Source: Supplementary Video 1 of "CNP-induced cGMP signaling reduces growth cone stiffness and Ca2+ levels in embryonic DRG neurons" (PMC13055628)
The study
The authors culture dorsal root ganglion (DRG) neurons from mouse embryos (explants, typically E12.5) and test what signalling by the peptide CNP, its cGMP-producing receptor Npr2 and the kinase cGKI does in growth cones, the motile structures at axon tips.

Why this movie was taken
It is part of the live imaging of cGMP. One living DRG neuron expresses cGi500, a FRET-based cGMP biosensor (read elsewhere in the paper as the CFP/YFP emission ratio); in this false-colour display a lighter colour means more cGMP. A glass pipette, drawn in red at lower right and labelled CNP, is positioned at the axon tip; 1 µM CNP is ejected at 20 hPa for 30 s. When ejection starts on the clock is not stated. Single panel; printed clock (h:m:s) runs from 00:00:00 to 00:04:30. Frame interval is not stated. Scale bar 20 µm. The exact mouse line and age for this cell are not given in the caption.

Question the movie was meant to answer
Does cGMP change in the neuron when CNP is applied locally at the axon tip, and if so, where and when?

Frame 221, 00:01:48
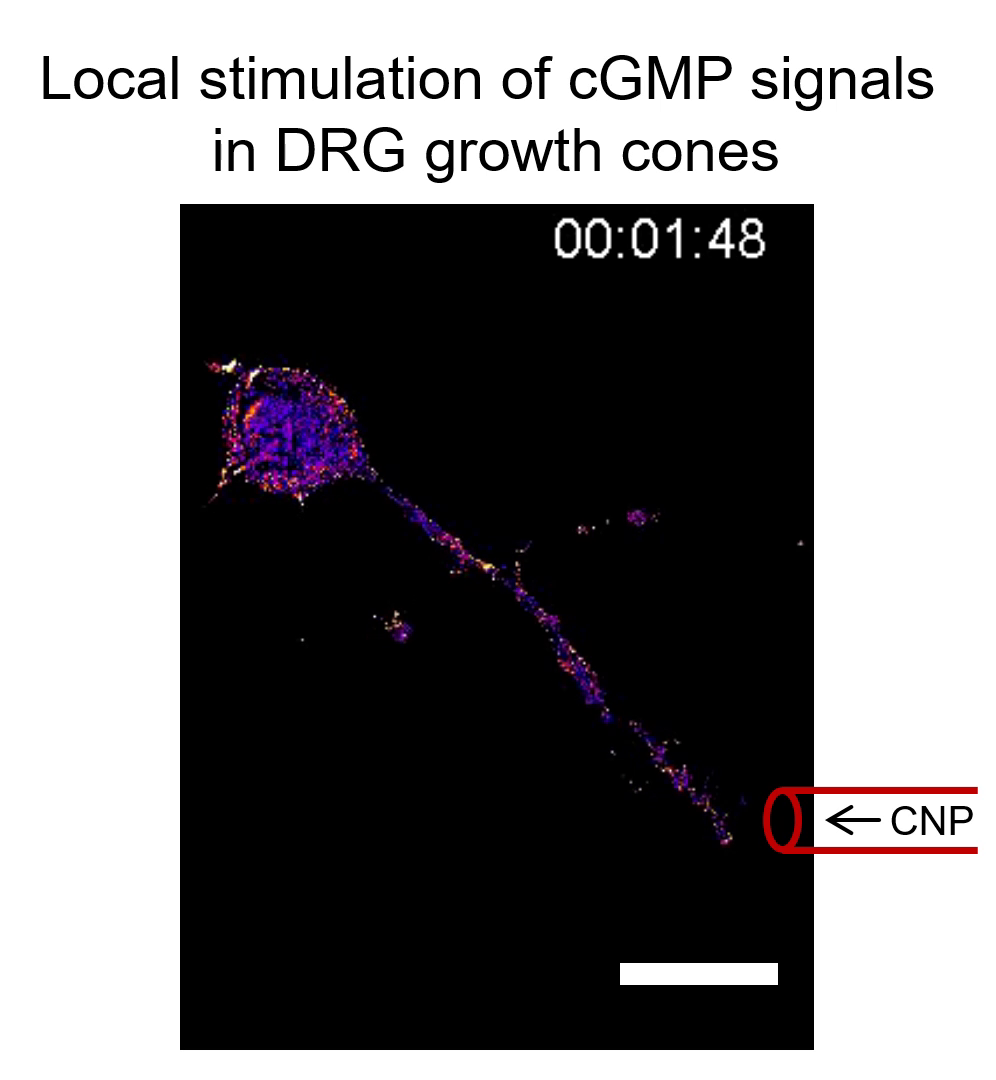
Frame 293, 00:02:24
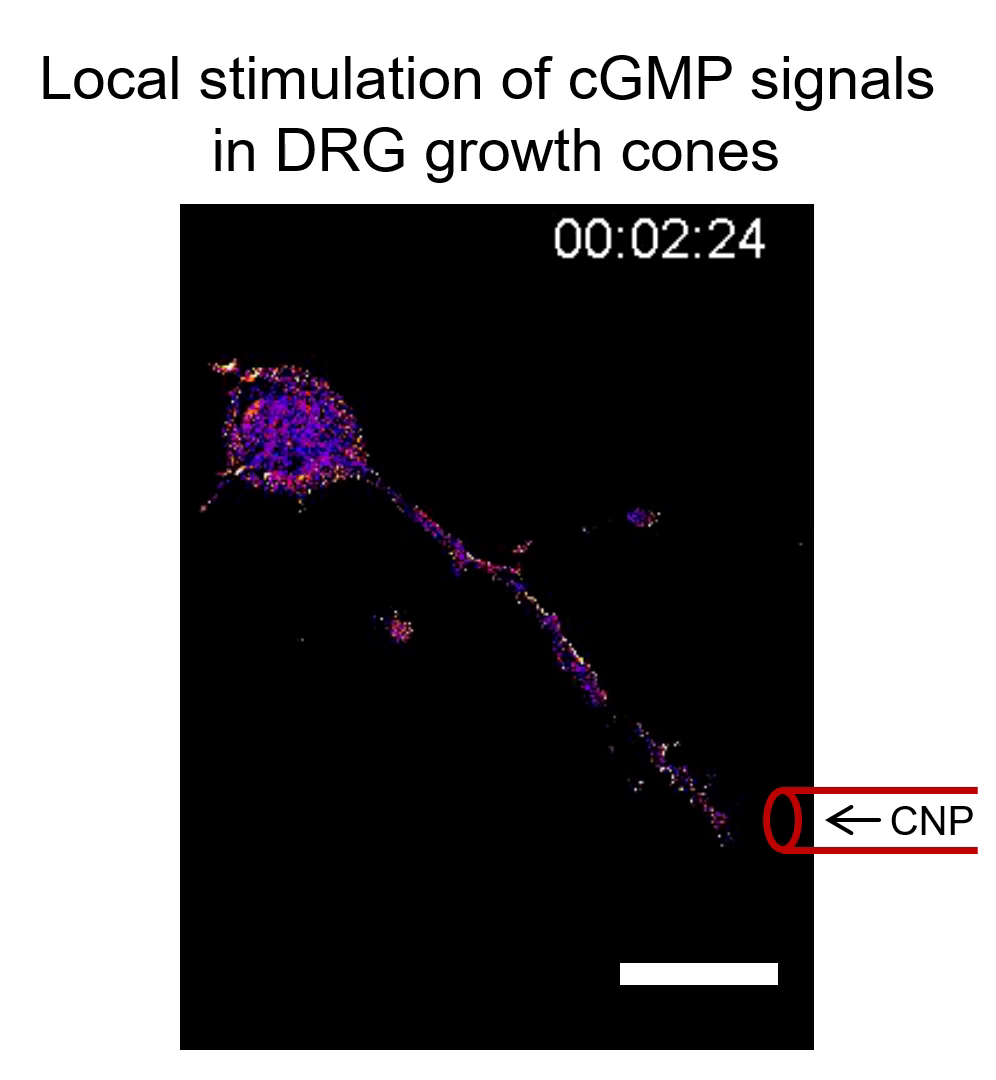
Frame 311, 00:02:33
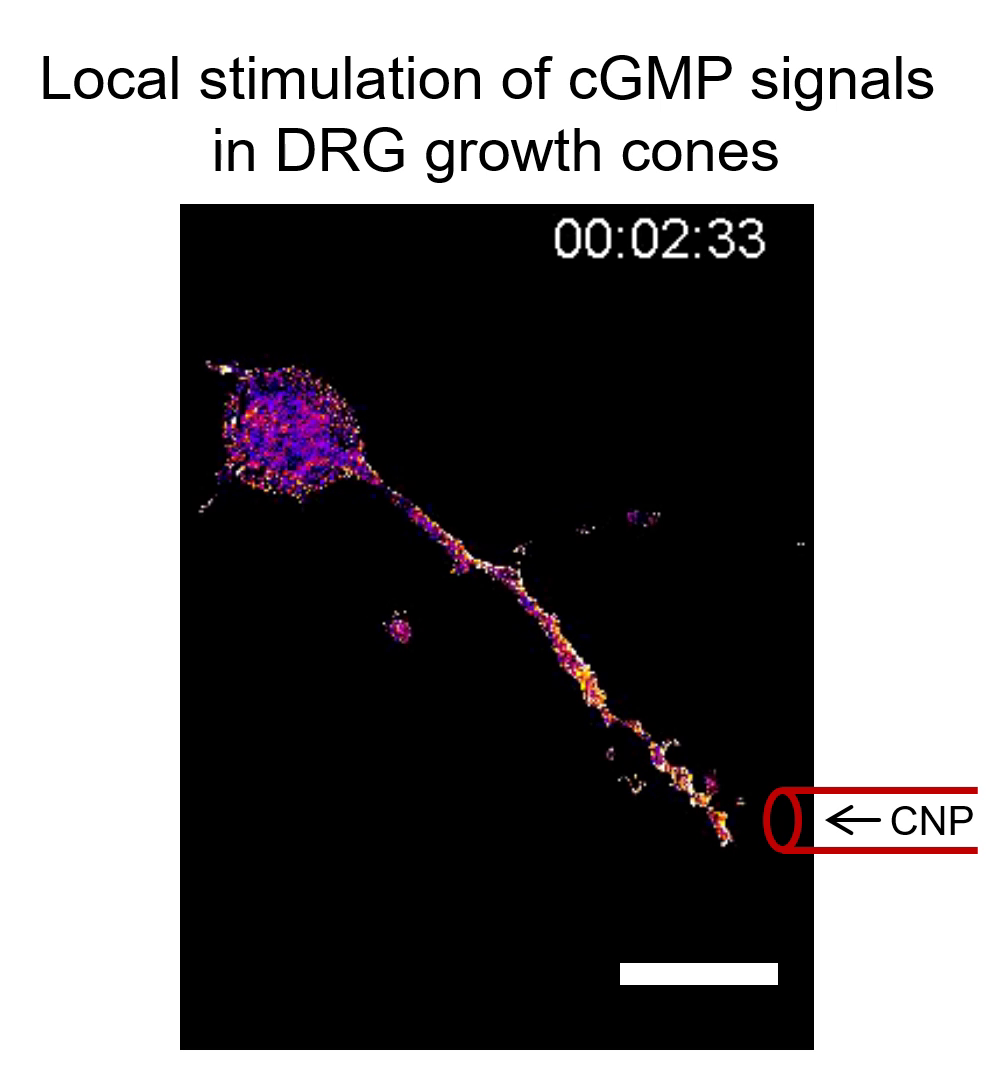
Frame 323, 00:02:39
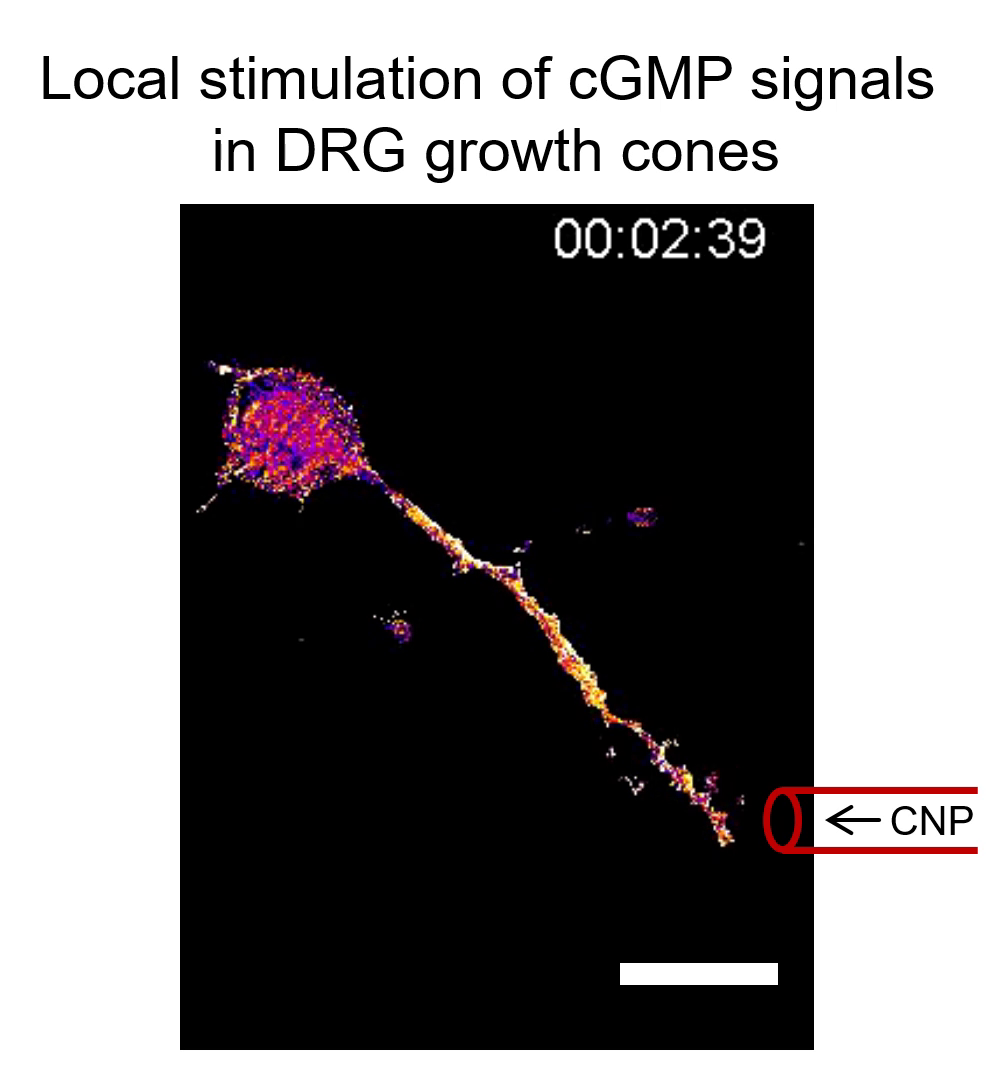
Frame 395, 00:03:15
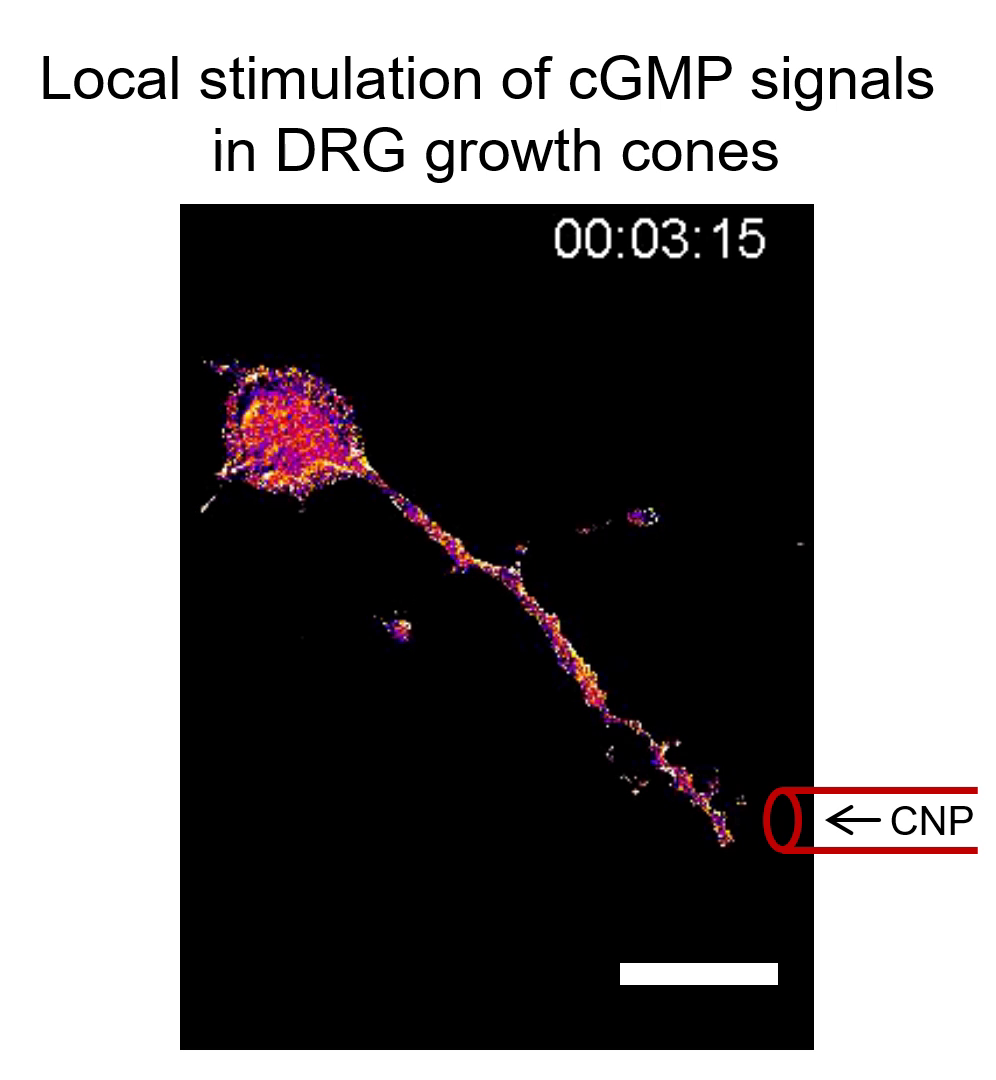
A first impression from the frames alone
A tip-first cGMP rise covers the whole axon in about 6 s, at the edge of what diffusion from the tip alone could do. Seen: the tip is low at 00:02:24, it leads at 00:02:30, nearly the whole shaft is high by 00:02:39, and the soma brightens last, peaking around 00:02:45 to 00:02:51. The half-rise times in my notes are roughly evenly spaced along the axon. Established: a small molecule diffusing from a fixed source slows with distance and leaves a falling gradient. Inference: even spacing without a lasting gradient suggests that CNP carried along the axon switches on shaft Npr2 in sequence, or that the axon boosts the signal as it travels. Phosphodiesterase saturation near the front could also help cGMP spread. With 3 s sampling, fast diffusion is not excluded.

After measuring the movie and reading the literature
CGMP rise sweeps from axon tip to soma
In one filmed neuron, after the peptide CNP was puffed at the axon tip, the cGMP signal rose first at the tip, spread over about 60 µm of axon in roughly three seconds and reached the cell body about three and a half seconds later; the film cannot tell whether cGMP or the peptide itself travelled.

The deciding tests cannot be run: there is one cell, no dye, no vehicle puff, no tip-only uncaging and nothing faster than 3 s. What follows is a description of one event plus inference.

A growth cone that meets CNP makes cGMP through Npr2. In this neuron the signal does start there. All axon segments are at baseline at 2:27. At 2:30 the distal 15 µm has reached about a third of its peak and mid-axon about a tenth. At 2:33 the level falls with distance: 0.74 at 25 µm, 0.55 at 37 µm, 0.25 at 62 µm. Most of the shaft is near its peak by 2:36, all by 2:39; the soma reaches half at about 2:38 and peaks at 2:48-2:51. The tip lead is five times larger than anything the same measure gives at 28 earlier samples. The cell shifts by at most one pixel, and detached pieces do not jump with the axon.

The argument drawn from this is weaker. A gradient falling from the tip is present at 2:33; it lasts one to two samples. Even spacing does not separate the mechanisms: at half-rise, distance and distance squared leave 0.35 and 0.37 s, and only the 75% level leans linear. With realistic noise the linear law wins 63% of draws.

Models give mixed evidence. A source only at the tip with free diffusion gives roughly the right order and times, but needs micromolar cGMP and a nearly saturated sensor to make shaft and soma as bright as the tip, and then misses the early tip rise. A short search put it level with a moving CNP front. A longer one favoured the front, at 8.5 µm/s with diffusion, 708 against 831-1791. All models fit poorly, the mixed model did not converge, and all longer-search fits leave the axon near the soma too high at 3:00. The reader's first idea, CNP carried along the axon, is therefore plausible, though not for the reason given; pressure ejection in a superfused bath makes it a delivery effect. Npr2-dependent shaft softening with bath CNP fits a responsive shaft. Active boosting is unneeded and untested. A late soma fits a large volume fed by a thin process, as described for cAMP in striatal neurons (PMC4346624).

The source paper states in words that cGMP rose in the growth cone and then spread to the soma. None of its five figures plots it. Only the timing, from one cell, is added here.

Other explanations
1. Tip-only production and diffusion. For: gradient at 2:33; distance-squared fits half-rise as well as distance; late soma. Against: scores 831-1791 vs 708 for the front, misses 2:30, needs micromolar saturation. About 25%.
2. CNP carried along the axon. For: best longer-search fit; 20 hPa ejection, superfused setup; pipette drawn about 7 µm away; Npr2-dependent shaft softening with bath CNP (Fig 1). Against: flow direction and plume unknown; shorter search gave no advantage and an overly abrupt soma (0.56-0.69 at 2:36 vs 0.34). Contributes in about 65%. This is a delivery effect, not new axon biology.
3. Active boosting or regeneration in the axon. For: roughly even spacing; shaft display amplitude at least that of the tip. Against: spacing does not discriminate; display amplitude depends on thickness, edge noise and saturation. Not modelled. About 4%.
4. Phosphodiesterase saturation at the front. Not modelled, no inhibitor data; about 5% as a necessary factor.
5. Artefact of motion, display or drift for the sweep itself. Against: a check shifts, detached objects, pre-puff placebo. About 3%. Slow baseline drift is real.

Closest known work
Nearest: PMC13055628 (source, opened): same movie, reports tip, axon, soma order. What is left as new is only the timing in one cell and the finding that it does not discriminate mechanisms.
PMC4346624 (opened): cAMP uncaged at points on striatal dendrites; juxtanuclear cAMP falls with distance; thin dendrites amplify, soma is a sink. Same: local cyclic nucleotide reaching the soma. Differs: cAMP, dendrites, uncaging; no front timing along the process in the passages read.
PMC6166100 (opened): CNP in one axonal chamber enlarges DRG growth cones; no cGMP imaging in the passages read.
PMC6820734 (opened): cGi-500 EC50 about 0.5 µM and sympathetic neuron cGMP; no spread along neurites in the passages read.
PMC4230202 (opened): review of cyclic nucleotide compartments; no CNP sweep in the passages read.
PMC10300027 (not opened; abstract only): repellents induce spatially segregated messenger signals.

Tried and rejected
RGB inversion with the Fire table: large residuals, replaced by luma. Even spacing as evidence against diffusion: rejected. Unconstrained model fits: misleading, since normalising hides near-zero soma signal. Claim that tip-only fits as well as a front: held in the short search, reversed in the longer one, withdrawn. Claim that decay near the soma favours direct exposure: withdrawn, as the front also fails there. Motion jump at onset: none. Ten literature searches gave no measured cGMP front along an axon after local natriuretic peptide; absence in this search is not proof.

